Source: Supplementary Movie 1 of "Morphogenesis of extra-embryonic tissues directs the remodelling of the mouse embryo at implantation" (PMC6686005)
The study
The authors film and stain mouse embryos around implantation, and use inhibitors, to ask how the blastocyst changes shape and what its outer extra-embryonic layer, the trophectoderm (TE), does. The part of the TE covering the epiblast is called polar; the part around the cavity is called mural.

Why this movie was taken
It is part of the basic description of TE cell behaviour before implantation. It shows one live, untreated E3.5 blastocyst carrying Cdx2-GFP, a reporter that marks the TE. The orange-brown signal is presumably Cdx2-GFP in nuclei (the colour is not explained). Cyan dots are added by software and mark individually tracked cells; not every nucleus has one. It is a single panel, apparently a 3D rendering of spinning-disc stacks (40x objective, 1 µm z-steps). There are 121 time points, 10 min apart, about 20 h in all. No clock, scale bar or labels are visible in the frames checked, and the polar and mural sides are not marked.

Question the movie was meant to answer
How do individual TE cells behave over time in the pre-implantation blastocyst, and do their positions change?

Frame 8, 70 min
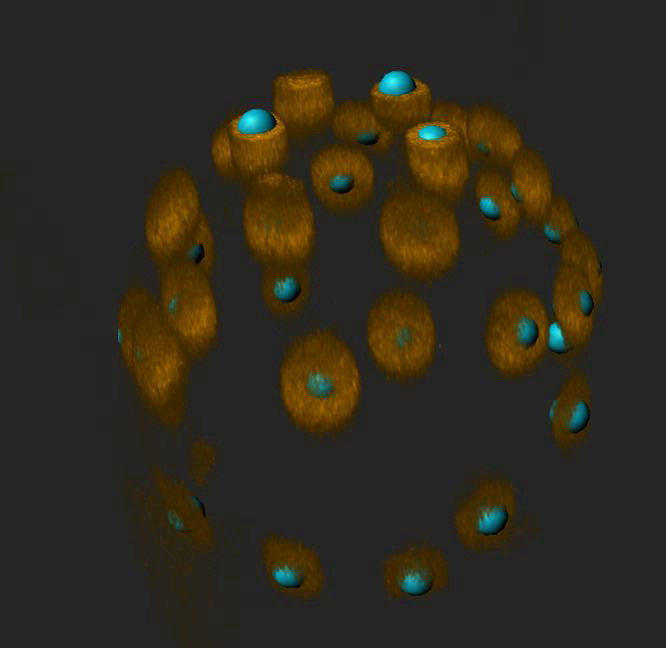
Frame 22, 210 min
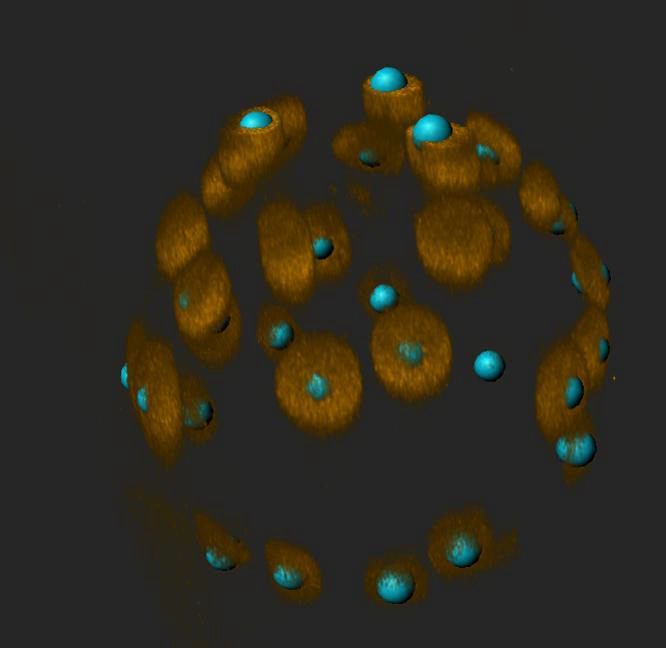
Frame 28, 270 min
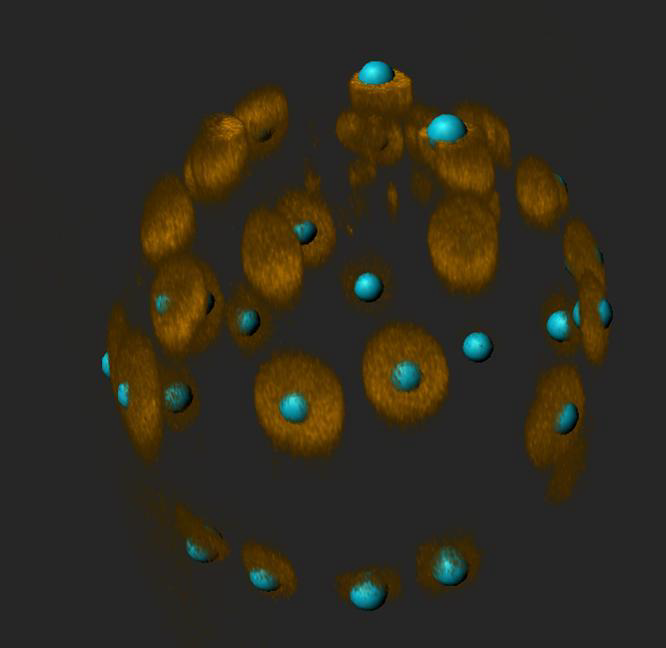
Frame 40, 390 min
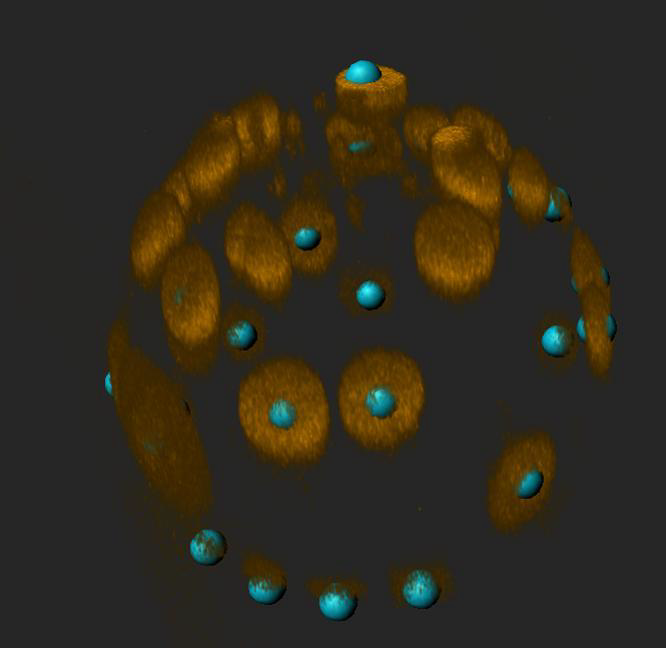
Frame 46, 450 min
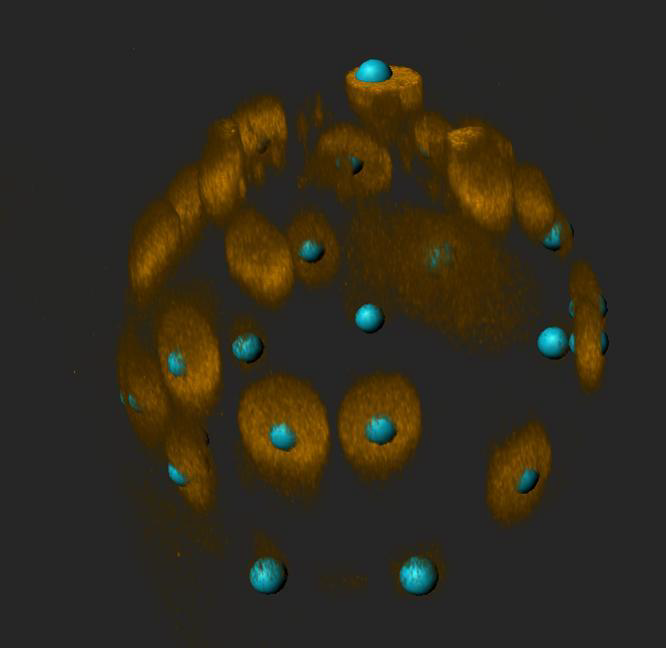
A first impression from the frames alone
TE on both faces shifts away from the crowded cap while cells just below the cap hold back. Seen: the two central near-face nuclei, a flank nucleus and a far-side tracked nucleus all move toward the sparse end, whereas the large nuclei just below the cap and the sparse-end row barely move. By 430-440 min the central nuclei sit nearer the sparse-end row and farther from the sub-cap nuclei than at 160-170 min. Inference: rolling would move near and far faces oppositely and translation would move everything, so non-uniform TE flow, or local expansion below the cap with compression beyond it, fits best. If the cap is polar, this is polar-to-mural displacement. Caveat: the cap is cut by the stack edge, so its fixed upper limit is not a tissue landmark; the argument rests on relative nuclear distances and the visible sparse end.

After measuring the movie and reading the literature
Outer embryo cells drift away from the pole
In one mouse blastocyst, three outer-layer nuclei around the middle of the near side move away from the crowded pole while two nuclei just below that pole lag behind. This fits the known polar-to-mural flow that the movie was made to show, but the matching shift on the far side looks like a brief roll and shrinkage of the whole embryo.

The mouse trophectoderm is thought to feed cells from its polar part, over the epiblast, into its mural part, around the cavity. The first reader saw mid-shell nuclei on both faces of one E3.5 blastocyst slide away from the crowded cap while nuclei just below the cap held back.

The main limit comes first. The decisive test, 3D registration, cannot be run on a 2D render. If depths are left free, a 21 degree roll fits frames 20-44 to within 9.8 px, though only by placing the right sub-cap nucleus and the far nuclei near the mid-plane. The case against rolling therefore rests on nuclei lying on the shell.

The near-face relative movement is there. Over frames 17-44, 3 of 3 measured mid-shell nuclei moved 70, 49 and 110 px toward the sparse end, while 2 of 2 sub-cap nuclei moved 10 and 23. The gap between central and sub-cap pairs opened at 1.64±0.15 px per frame and the gap to the sparse-end row closed at 1.55±0.17. With shell depths, rotation, translation and scaling leave 27 px over frames 20-44, against at most 14 in simulated rigid motion. The contrast survives leaving out any one point. Without the whole bottom row, only one of the two sub-cap nuclei still lags.

The far face does not support flow. After frame 20, 0 of 3 far dots advance more than 8 px. Their earlier shift falls in frames 17-20 and fits a 6 degree roll with 11% shrinkage.

The central nuclei slow after frame 44. The right sub-cap nucleus enters mitosis at frame 46.

Non-uniform polar-to-mural displacement is the best reading, at about 65%. Cause is untested, and nuclei alone cannot separate flow from local stretch. Fig. 1e,g appears to mark mid-shell cells as mural at the start, so their shift does not show polar cells leaving the polar patch.

Movie 2, at E4.5, shows a flat mean polar-to-mural separation, but it is a weak control.

The source paper reports the flow from this very movie: Fig. 1d labels top and bottom polar and mural, Fig. 1e-g plots tracks and displacement, and the text says the flow was already known. Fig. 1f already shows shorter arrows near the cap. Supplementary Fig. 1a shows a second E3.5 embryo. What remains new is small: numbers for the sub-cap lag, the slowing, and the roll-and-shrinkage step. Verdict: real in part, and already in the source paper.

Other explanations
1. Rigid roll, drift or scaling alone. FOR: fits frames 17-20 including the far-side jump, and fits 20-44 if depths are free (9.8 px). AGAINST: needs the right sub-cap nucleus at the mid-plane although it looks as large and bright as near-face nuclei, and far-side dots there too; fails with shell depths. About 12% for the near-face result, about 85% for most of the far-side shift.
2. Local stretch from cavity re-expansion with sub-cap cells anchored over the inner cell mass. FOR: about 11% shrinkage in frames 17-20, and the gap opens just below the cap; the fit without the bottom row takes 17% scaling. AGAINST: scale is 1.01 when the bottom row is included. About 30% as a contributor, overlapping with the best explanation; nuclei alone cannot separate the two.
3. Sub-cap lag from cell-cycle state. FOR: the right one enters mitosis at frame 46. AGAINST: by eye the left one stays in place until a division near frame 103; its identity was not tracked beyond frame 44. About 10%.
4. Clipping or depth attenuation. It cuts the cap flat and dims the bottom, but the argument does not use the cap edge. About 5%.

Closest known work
PMC6686005 (opened; the source) is the nearest: same embryo, same direction, tracks and displacement maps, and it states the flow was already known (refs 9, 28-30). Left as new: only the sub-cap lag in numbers, the slowing after about 430 min, and the roll-and-shrinkage step at frames 17-20.
PMC7816124 (opened by passages): later polar TE mechanics after the boundary forms; cites Copp 1978 and 1979; no pre-implantation flow measurement in the passages read.
PMC8967280 (opened by passages): mural CDX2 down-regulation; no flow in the passages read.
PMC13641924 (not opened): TEAD4 and TE cell positioning, abstract opening only.
From memory, not tested: Copp 1979 and Gardner 2000 described polar-to-mural flow by labelling.

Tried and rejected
- Automatic centroids on orange nuclei sat about 15 px low, so only displacements were used, and cyan dots where available.
- Linking from frame 19-20 missed the far-side jump; reading dots frame by frame from 17 exposed it.
- One rigid fit over 17-44 (residual 39 px) mixed the contraction with later movement, so it was split at frame 20.
- The cap top was rejected as a landmark: nuclei there are cut flat.
- Bottom-row identities are uncertain (chained dots skip up to 21 px in one step); leaving out any one of them keeps the contrast at 40-46 px, but leaving out all three weakens it.
- The left flank nucleus (+62 px by eye) was left out of the count because it was not tracked reliably.
- Free-depth fits were kept as evidence against, not as a preferred model.

